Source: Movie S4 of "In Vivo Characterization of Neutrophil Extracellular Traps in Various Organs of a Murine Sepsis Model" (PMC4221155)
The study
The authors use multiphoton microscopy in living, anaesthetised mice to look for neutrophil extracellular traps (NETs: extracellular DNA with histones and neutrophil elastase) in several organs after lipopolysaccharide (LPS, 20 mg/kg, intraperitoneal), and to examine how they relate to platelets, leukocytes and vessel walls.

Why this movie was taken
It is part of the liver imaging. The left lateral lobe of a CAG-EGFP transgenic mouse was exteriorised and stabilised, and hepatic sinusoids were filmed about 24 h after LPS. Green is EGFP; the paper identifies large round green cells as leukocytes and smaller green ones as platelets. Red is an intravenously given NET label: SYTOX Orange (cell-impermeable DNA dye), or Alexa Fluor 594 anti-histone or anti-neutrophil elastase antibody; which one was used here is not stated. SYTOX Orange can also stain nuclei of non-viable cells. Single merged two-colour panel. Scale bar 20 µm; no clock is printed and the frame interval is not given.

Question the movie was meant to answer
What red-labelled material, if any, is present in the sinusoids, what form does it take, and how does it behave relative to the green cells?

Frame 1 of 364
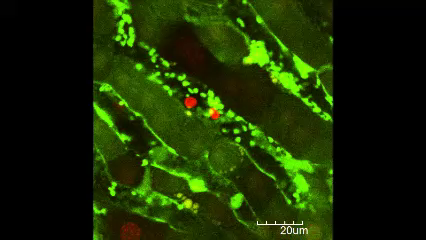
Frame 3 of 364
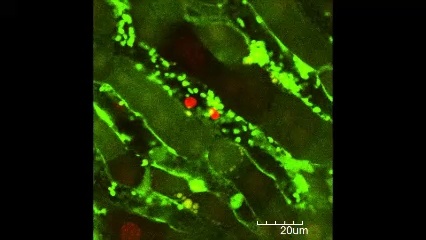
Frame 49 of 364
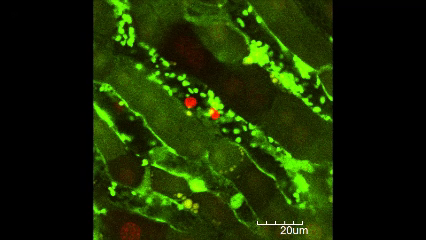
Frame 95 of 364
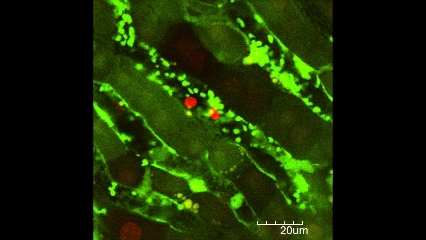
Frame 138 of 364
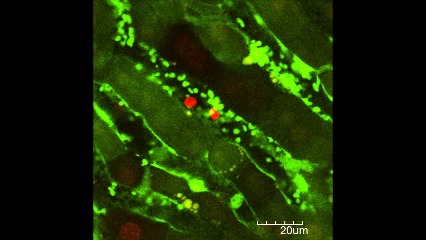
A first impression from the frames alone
Separated platelets stay fixed in the lumen as if held by an unseen scaffold, so stopped flow alone may not explain them. Seen: many platelet-sized bodies in the central sinusoid are separated by dark gaps. Some do not visibly touch the wall, a clump or a labelled body, yet frames 1 and 362, which lie at similar depth, show almost the same constellation. The notes offer stopped flow or adhesion. Inference: in still plasma, a free particle about 2.4 µm across should diffuse at roughly 0.16 µm²/s (Stokes-Einstein). If the movie lasts about 12 s, that is about 2 µm per axis, and a platelet should also tumble. Fixed positions would then mean the platelets are held by something dark here: fibrin, packed non-fluorescent red cells, contacts above or below the plane, or DNA threads too thin to detect. A scaffold hidden in both channels would matter, because absence of visible strands could not then mean absence of a mesh.

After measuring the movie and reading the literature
Separated platelets in liver sinusoid are held fast
In one small liver vessel of a septic mouse, 12 of 13 platelet-sized bodies that look separate hardly move, so they are held rather than floating; ordinary sticking is the likeliest reason, but the film cannot show what holds them.

What cannot be tested comes first. Nothing here labels fibrin, von Willebrand factor or red cells, and no calibrated z-stack covers both walls. The cause of holding is therefore untested, and my one test for hidden contacts failed its control.

The observation itself holds in the single sinusoid filmed. The file has about 48 distinct images; S3 has the same cadence and a clock stepping 0.254 s, so S4 probably lasts about 12 s. Of 13 platelet-sized bodies that look separate, 12 move no more than the surrounding tissue or only slightly more (5-s MSD 0.021 µm² or less). The group median is 0.0055 µm², against 0.0070 for tissue and 3.25 for free diffusion. Inserted motion 80 times slower than free was detectable. Eleven of 13 kept their orientation. After the focus left and returned, the median shift was 0.054 µm. Body 122 is the exception: it wandered and dimmed, and neighbour 85 also crept.

Stopped flow across the field does not explain this. Cells streamed through the upper-right vessel, and in the adjoining stretch of the same lumen one body moved several micrometres and apparently returned. The reader was right that still plasma alone is not enough.

What holds them? Ordinary adhesion to wall or neighbours is likeliest, about 65%. In the home plane 11 of 13 lie within 1.33 µm of another bright object. In single planes of the focus excursion 4 of 13 lie in a large bright component at every threshold, and 5 of 13 never do. Three are bright through all planes. I first took merging in a focal projection as proof of contact. Displaced projections merge more bodies (10-12 on average, against 5-8), so that evidence is withdrawn. Dark packed red cells, or an unlabelled scaffold, each at about 15%, remain open. The moving body is 6-13 µm away and cannot exclude local packing.

It did not repeat: none of three other movies shows such a constellation. S3 platelets flow, although one S3 region also scored 0.61 for persistence because it includes fixed structures (reason inferred).

The paper shows this field in Fig. 2A-iii and reports sinusoidal platelet aggregation, to-and-fro flow and occlusion, but no single-platelet motion. Platelets sticking in septic rat sinusoids were counted in 2006 (PMC1550823). The motion measurement is new for this movie; the biology is already known.

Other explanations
1. Unlabelled scaffold (fibrin, VWF, thin DNA) as the main holder: about 15%. For: fixity including orientation; 5 of 13 without visible contact; sinusoidal fibrin after LPS in rats. Against: no label, no direct sign, gaps mostly small, a body moves in the adjoining lumen.
2. Packed non-fluorescent red cells in stopped blood: about 15%. For: the gaps are dark and quiet (frame-to-frame SD 4.5, like the left lumen 3.5). Against: to-and-fro motion beside them, but that is a neighbouring stretch 6-13 µm away, so local packing is not excluded.
3. Free platelets in still plasma: under 1% for the 12 fixed bodies. Body 122 is slower than free by about 30 times but does move.
4. Repeated frames or too short a film: about 1%. Repeats were collapsed, other cells move in the same images, and free motion would show in one step. If the inferred clock were wrong by tenfold, the bodies would still be far below free diffusion.
5. Some bodies are not platelets (fragments, endothelial or Kupffer processes): about 4% as the main account; identity rests on size and EGFP only.

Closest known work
Nearest: PMC1550823 (opened), intravital microscopy in septic (CLP) rats: platelets sticking in liver sinusoids increase from 1 h; 'stickers' adhere over 30 s; thrombotic sinusoids 11% at 20 h. Same: platelets held in sinusoids in sepsis. Differs: rat, CLP, no sub-pixel motion test, no gap question. What is left as new is only a measurement: in one sinusoid, 12 of 13 apparently separate bodies move no more than tissue.
PMC8997834 (opened): LPS rats, sinusoidal fibrin and VWF release; platelets not evaluated.
PMC7527534 (review, opened): platelets attached in sinusoids and on Kupffer cells.
PMC4221155 (source, opened): aggregates, to-and-fro flow.
PMC6053440 (not opened, abstract): red cells on intravascular VWF strings.

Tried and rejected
Projection over the focal excursion as proof of hidden contact: I had counted merged bodies as support (and miscounted 7 for 8 at threshold 90), but displaced projections merge more; withdrawn. Centroid tracker slid onto bright neighbours; replaced by template registration with inserted-motion controls. Frame interval of over 1 s guessed from the 4 µs pixel dwell: dropped for the S3 clock. Lumen background against focus to locate the vessel floor: gap by 122/124 rises 37 to 61 against parenchyma 98, suggestive only.

